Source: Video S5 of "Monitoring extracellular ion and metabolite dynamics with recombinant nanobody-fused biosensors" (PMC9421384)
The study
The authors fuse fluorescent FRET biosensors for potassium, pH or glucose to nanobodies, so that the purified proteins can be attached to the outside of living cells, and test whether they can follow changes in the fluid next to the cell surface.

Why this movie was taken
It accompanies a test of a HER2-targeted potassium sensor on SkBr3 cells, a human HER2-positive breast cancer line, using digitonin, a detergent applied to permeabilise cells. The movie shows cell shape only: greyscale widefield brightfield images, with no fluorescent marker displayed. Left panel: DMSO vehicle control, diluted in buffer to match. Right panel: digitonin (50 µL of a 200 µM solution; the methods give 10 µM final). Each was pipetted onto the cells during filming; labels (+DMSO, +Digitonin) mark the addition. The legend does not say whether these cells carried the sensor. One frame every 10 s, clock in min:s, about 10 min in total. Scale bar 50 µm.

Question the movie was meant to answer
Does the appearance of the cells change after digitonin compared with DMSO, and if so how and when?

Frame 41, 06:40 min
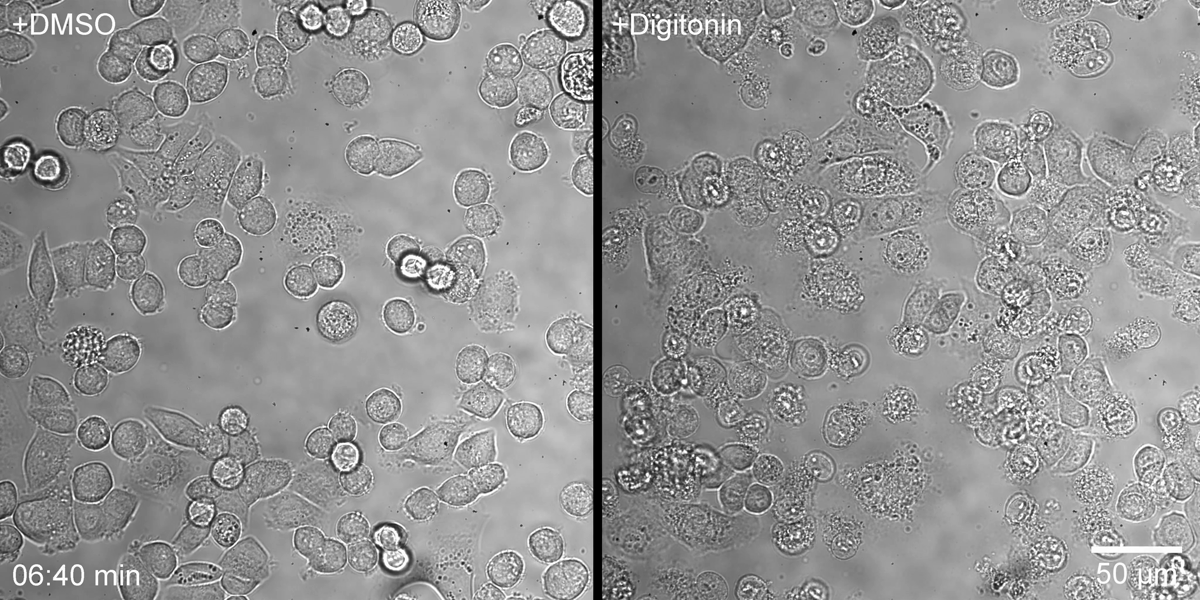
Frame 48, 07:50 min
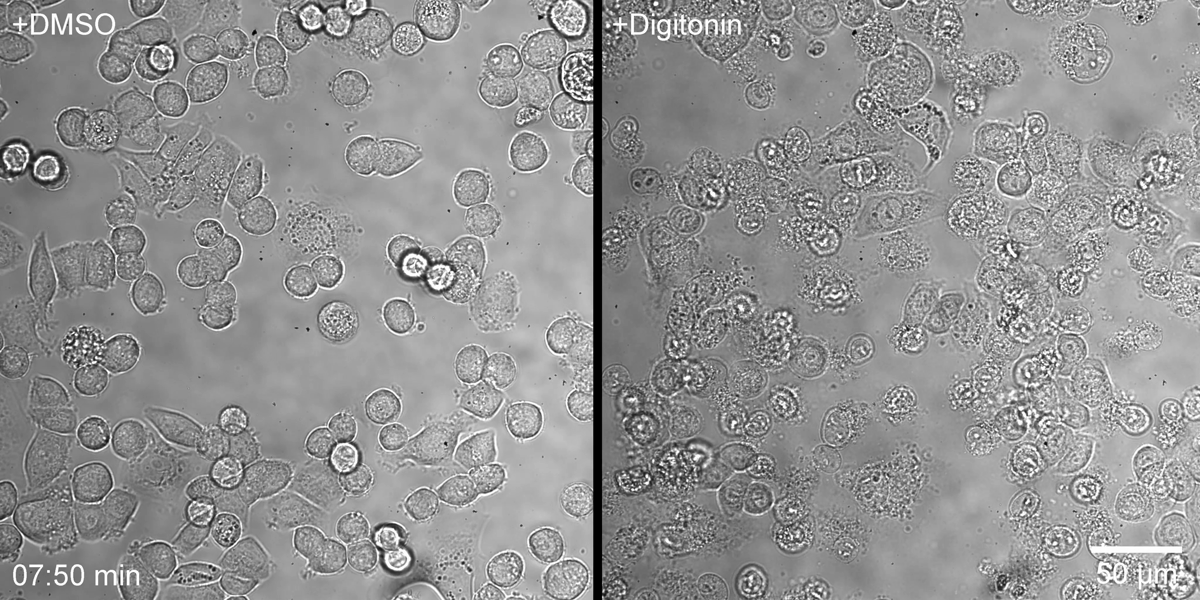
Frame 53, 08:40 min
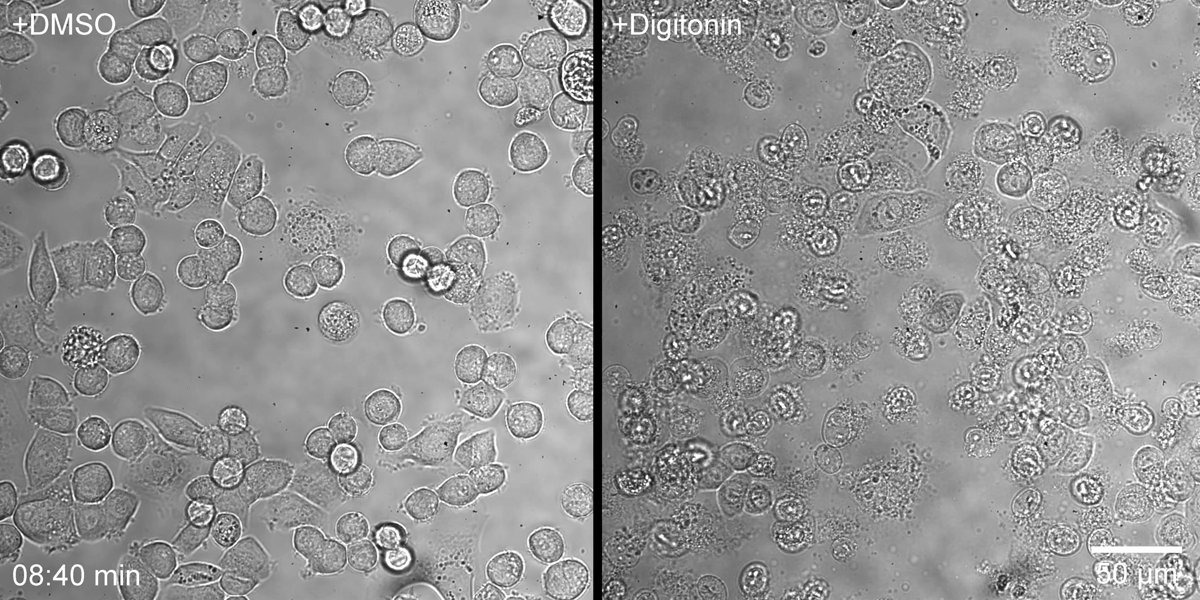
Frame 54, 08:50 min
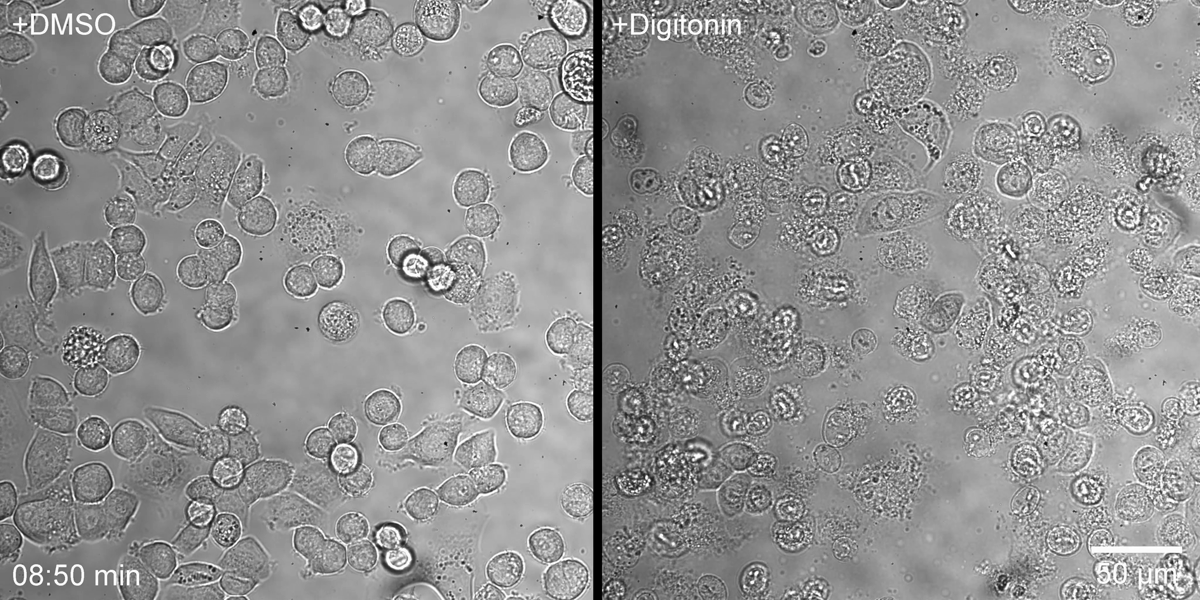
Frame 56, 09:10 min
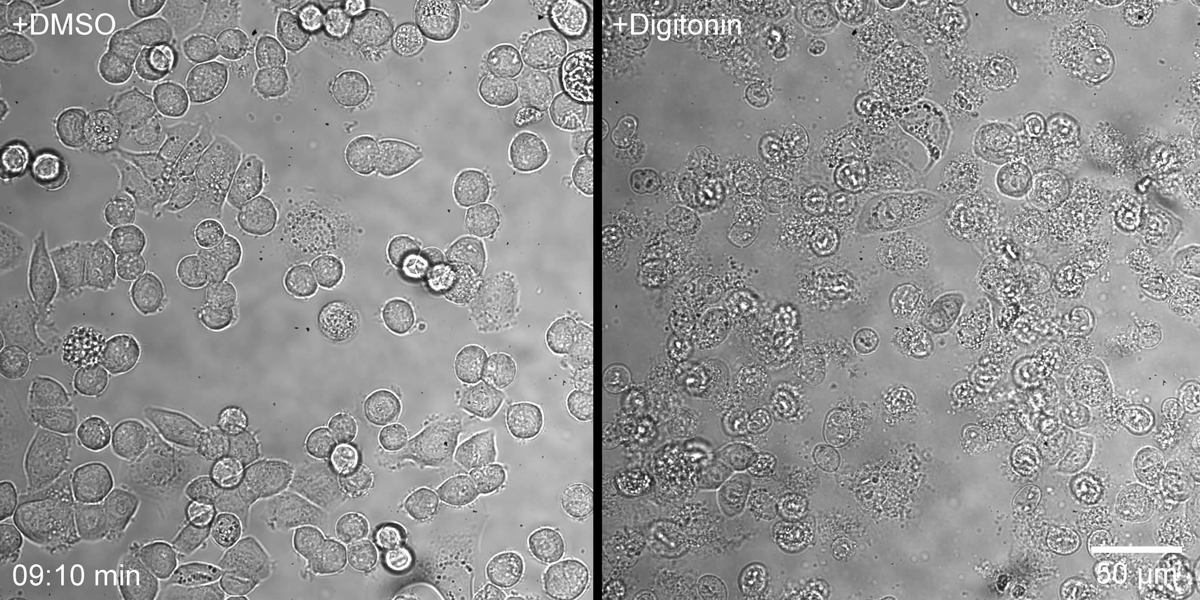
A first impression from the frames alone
Some cells become coarsely granular while their smooth border persists for minutes, so granularity and rim loss can be separate steps. Seen: the packed-cluster cell holds coarse granules inside a smooth edge well before the edge is lost by frame 61. The other large cell opens a gap between its granules and its border around frame 48, and loses the border only by frame 56. Many other cells change both features within 10-30 s. Inference: coarse granules may not only be organelles unmasked by cytosol loss. Mitochondria and endoplasmic reticulum may swell or fragment after calcium, sodium or ATP changes through a small leak while protein is still retained. Such cells would be a visible ion-leaky, protein-tight intermediate, the state most relevant to an extracellular potassium sensor.

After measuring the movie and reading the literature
A few dying cells turn grainy before edge loss
After digitonin, two named breast cancer cells turn grainy inside a smooth outer edge for about 2.5 to 4 minutes before that edge suddenly fades, but most measured cells changed both features nearly together or in the other order, and the film cannot show whether protein was still inside.

Digitonin binds membrane cholesterol and makes cells leak. The first reader saw cells turn grainy while a smooth edge persisted, and proposed an intermediate that leaks ions but holds protein. The tests that would settle this, a cytosolic protein, organelle markers and calcium control, cannot be run on brightfield images. The mechanism is therefore untested.

What is seen holds for the two named cells. In the packed-cluster cell, interior texture doubles between frames 30 and 58 inside a smooth outline with a clear peripheral zone; edge contrast drops finally at frames 59-61. In the large cell above the spread one, texture rises from about frame 40, a gap opens by about 44, and the edge collapses at 54-56. Vehicle patches changed by at most 1.28-fold over the matching interval, against about 2.1 for the packed-cluster cell.

It is not a general rule. Among 15 of 21 hand-picked cells that reached both thresholds, texture led by at least 20 s in seven, both changed within 10 s in five, and edge contrast fell first in three. Only two led by a minute or more, and one of those showed mainly its nuclear outline.

Other measurements also count against the stronger reading. The packed-cluster cell's border had lost half its contrast by frame 50, mirroring its texture (r = -0.97), as diluted or leaking cytosol would. The large cell's texture never exceeded its own early level before the final step, and on the stricter cut leads by only 10 s. Grain size did not change. Some untreated cells are granular from the start.

The best inference for these two cells is graded leak and water entry, which dilute the cytosol and lift the membrane off, followed by rupture. Early organelle change with protein retained is possible but less likely.

The source paper reports potassium rise, swelling, rupture and death. Figure S7 shows brightfield at only 0 and 8 minutes, Figure 5 has no digitonin, and the passages found give no such ordering. The closest work, on pyroptosis, already shows with markers that swelling and mitochondrial fragmentation precede sudden rupture and protein permeability; digitonin is known to permeate vesicles before rupturing them. What is left as new is small: a label-free example in two digitonin-treated SkBr3 cells. Repeating with cytosolic GFP, mitochondrial and calcium markers and the surface potassium sensor in the same cells would decide it.

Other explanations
1. Organelles remodel while protein is retained (the reader's inference). For: A's early texture at unchanged halo; the order is known with markers in pyroptosis. Against: B's halo halves meanwhile; A's early texture is within its own earlier range; a >=60 s lead in only 2 of 15 cells, one of them nuclear outline. No protein or organelle test exists here. About 20%.
2. Protein already leaking through pores, granules unmasked inside a remaining envelope. For: B's mirror-image fall; V's and P's long-lived faint rims; digitonin pores in vesicles exceed 2 nm and vesicles fill before rupture. Against: the late step in halo, with A's texture jump. Not separable from dilution here. About 15%.
3. Border belongs to a neighbour. Against: free edges of A and B face background and fade with their own interiors. Under 3%.
4. Focus or display drift. Against for B: 2.1 versus at most 1.28 in DMSO patches, and neighbours change at different times. It remains possible for A's early texture. Under 3% for B.

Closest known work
Nearest: PMC6294780 (opened), single-cell pyroptosis: restrictive pores, swelling, mitochondria rounded and fragmented before sudden rupture and full protein permeability. Same order, with markers; differs in trigger, cell type and longer lag. Left as new: only that two digitonin-treated SkBr3 cells show a comparable visible order in label-free images.
PMC11633230 (opened): Bordetella BteA; calcium influx and ER and mitochondrial fragmentation precede colloid osmotic lysis. Same order, other trigger.
PMC8167089 (opened): ferroptotic nanopores, calcium rise and a swelling bleb before bursting. Same two-step leak and burst; no granularity.
PMC10987646 (opened): ion flux and swelling precede NINJ1-driven rupture in ferroptosis. Other trigger.
PMC6332127 (opened): digitonin permeates intact cholesterol vesicles, which then rupture. Same agent, no organelles.
PMC6994697 (opened): label-free phase imaging; blebs, swelling, then steep mass drop. Other drugs and time scale.
PMC9047449 (opened in part): label-free necrosis dynamics; no matching order seen in those passages.

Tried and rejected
A general 'granules first' rule: rejected by a check (7 first, 5 together, 3 reversed, of 15). Whole-disc texture for A: contaminated by overlying bright bodies, replaced by clean patches. Grain size: no change. Automatic rim tracker of a check: locks onto granules after bursting, replaced by a fixed-border halo, which also fails for Q and can miss cells that move. First DMSO patches fell on background; replaced. DMSO halo with fixed circles poorly aligned, not used, so halo has no matched control. Cells were hand-picked and visual scoring was unblinded.

